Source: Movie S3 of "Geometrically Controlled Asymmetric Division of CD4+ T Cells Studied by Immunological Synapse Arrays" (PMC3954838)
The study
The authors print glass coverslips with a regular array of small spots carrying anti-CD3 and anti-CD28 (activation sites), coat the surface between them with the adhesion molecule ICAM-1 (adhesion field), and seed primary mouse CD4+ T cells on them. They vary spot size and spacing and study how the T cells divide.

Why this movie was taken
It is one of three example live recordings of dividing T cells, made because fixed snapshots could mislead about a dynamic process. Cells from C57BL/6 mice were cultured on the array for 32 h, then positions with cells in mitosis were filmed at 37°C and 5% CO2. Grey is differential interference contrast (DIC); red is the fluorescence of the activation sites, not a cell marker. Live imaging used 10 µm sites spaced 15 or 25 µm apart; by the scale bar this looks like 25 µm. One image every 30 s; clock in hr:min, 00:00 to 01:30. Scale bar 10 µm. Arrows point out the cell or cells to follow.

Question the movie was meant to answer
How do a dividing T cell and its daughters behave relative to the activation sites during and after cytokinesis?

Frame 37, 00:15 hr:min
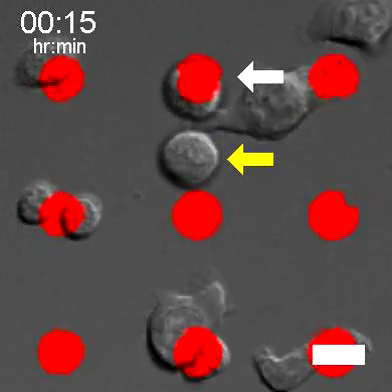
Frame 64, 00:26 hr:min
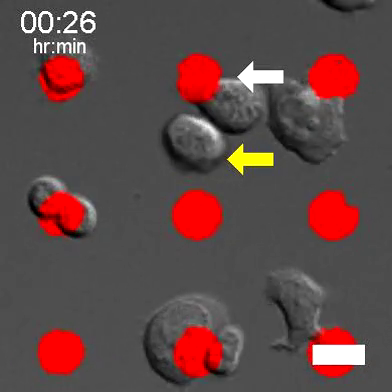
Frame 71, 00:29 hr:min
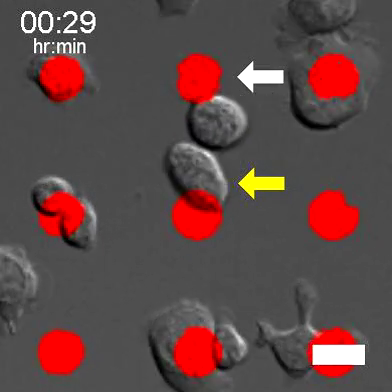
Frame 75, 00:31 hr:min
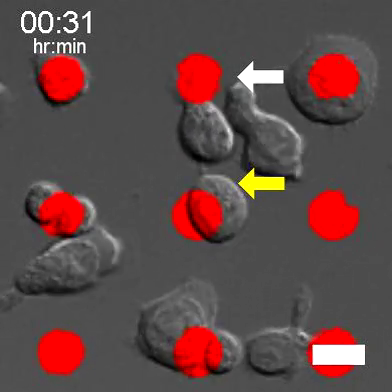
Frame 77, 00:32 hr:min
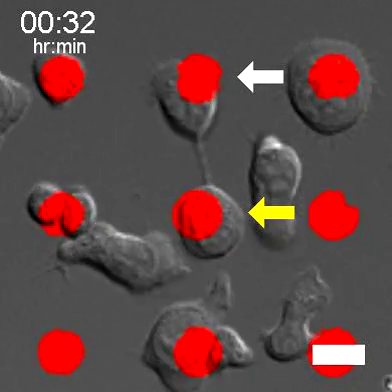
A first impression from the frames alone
Resident T cell cycles between centred disc and excursion, with recentring roughly every 11-16 minutes and many excursions toward the daughter. Frames show: the cell is disc-like and near-centred at about 00:20, 00:31, 00:43, 00:58 and 01:14, and displaced at about 00:15, 00:26, 00:36, 00:51-00:56, 01:04-01:12 and 01:27-01:29. Many displacements point toward the daughter, although at 01:00 it reaches the opposite way. Known: T cell synapses can break symmetry and re-form. Inference: stop and go may be a slow relaxation cycle of receptor signalling, desensitization, LFA-1 traction and re-engagement, with a directional bias from the neighbour. The sampling is sparse and this is one cell.

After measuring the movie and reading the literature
T cell strays and returns, rhythm unproven
One T cell sitting on a spot of activating antibody repeatedly slid partly off and came back five times in 90 minutes, but whether the timing is regular, or steered by the dividing neighbour, cannot be settled from this one cell.

Two things must be said first. The cause is untested, since the movie reports shape only. And the rhythm rests on one cell: spectral tests do not show it, while a test chosen afterwards gives borderline evidence for it.

The excursions are real. With 36 duplicate frames removed, I outlined the resident in 172 images. Its centre moves between about 1 and 9.5 um from the site centre. It is centred in five bouts starting at 17.5, 29.5, 41.5, 58 and 73.5 minutes, as the first reader listed. Between bouts the round disc becomes polarised, slides off and returns. It seems to keep hold of the spot, though the red overlay hides this. The site does not drift, and a tracker-free measure agrees (r=0.93).

Is it regular? Seven excursion peaks are 5.5 to 18.5 minutes apart, and one interval contains two excursions. Autocorrelation and spectrum look like ordinary wandering with a short memory (p=0.18-0.96), but would catch a cycle with 15-30% jitter only 52-13% of the time. The spacing of the five bouts is more even than wandering gives at five of six thresholds (p=0.024-0.071), not at the tightest (0.41), and less securely on the tracker-free measure (0.037-0.38). None of four other testable cells is regular. A loose cycle is possible, not shown.

The direction is strongly biased: 123 of 128 displaced samples are lower left, and six of nine excursion segments point within 25 degrees of the daughter. But the resident does not follow the daughter's position (r=-0.06, p=0.62), two segments point mostly down, and a tether point, lasting polarity or unseen cells would look the same. Residents without a dividing neighbour would be needed.

Large excursions occur in two of six cells: this resident and the anchored daughter in Movie S2, which goes off in several directions. The other four move less.

All five source figures were viewed. Fig. 5A prints this resident without comment, and the text follows only the arrowed cells. The behaviour is in print elsewhere: on 10 um anti-CD3 spots with ICAM-1, T cells keep protruding off the spot and stay because the outside part retracts preferentially (PMC5775504).

I conclude that this is a further example, in mouse CD4 cells at 32 hours, of known excursion and retraction on a small activating spot. Only the borderline-even timing is left as possibly new, and it needs many cells.

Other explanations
1. A loose intrinsic cycle of about 12-16 min. For: bout spacing 12, 12, 16.5, 15.5 min, p=0.024-0.071 at five of six thresholds; period tests had only 13-52% power for a jittered cycle. Against: spectral tests p=0.18-0.96; two excursions inside one interval; ring measure p up to 0.38; 0 of 4 other testable cells regular. About 20%. The proposed receptor desensitization/LFA-1 mechanism is untested.

2. Directional bias from the dividing neighbour. For: 6 of 9 excursion segments within 25 deg of the daughter's direction. Against: no coupling to its position (p=0.62); two segments mostly down; a fixed tether point, a notch in the spot, persistent polarity or unseen cells beyond the right edge would do the same. About 10%; it can coexist with either account. The needed test, many residents with and without a dividing neighbour, cannot be run here.

3. Imaging artefact. DIC shading and the hidden spot could bias the centre, but centred discs read 0.5-1.6 um off against 7-9.5 um in excursions, and a tracker-free ring measure follows the trace (r=0.93). Rejected for the excursions; may inflate the lower-left lean.

4. Pushing by passing cells. Contacts near 14, 25-28 and 85 min (and a check for 84.5 min in the neighbouring site); the 35-38, 51-57 and 62-72 min excursions show no obvious continuous contact. Partial at most; contact was judged by eye, not measured.

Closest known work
Nearest: PMC5775504 (opened). T cells on 10 um anti-CD3 spots 30 um apart with ICAM-1 plus CCL21. Same: cells keep protruding in different directions away from the spot yet remain, 'apparently because of interspersed preferential retraction from the non-stimulatory area'; also reported for other resting subsets. Differs: mainly human naive CD8, resting, chemokine present; protrusion and sampling indices, with no cycle time or direction bias in the passages read. Left as new here: only the example (mouse CD4 cells at 32 h, anti-CD3/CD28, next to a dividing cell) and the unproven, borderline-even bout spacing.

PMC7049817 (opened by passages): WASP actin foci keep the synapse symmetric; their loss precedes symmetry breaking. Same process class, no repeated cycle on a spot in the passages read. It cites Sims et al. 2007 on synapse relocation, not opened.

PMC2707003 (search opening only): LFA-1 drives asymmetric spreading in NK cells, NKG2D symmetric stop.

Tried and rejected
Two earlier segmentations lost the cell (51-58 min) or detached it from the spot. A first S1/S2 run used wrong site coordinates (redone). Neighbour coupling: no effect. Slow-out/fast-back asymmetry: weakened when the tracker ran backwards, so partly tracker hysteresis. My first draft said no other traced cell showed a comparable repeat; a check corrects this: both daughters have equally weak side peaks (0.20-0.21), none significant. Searches for a periodic version found none; they match titles and abstracts only.

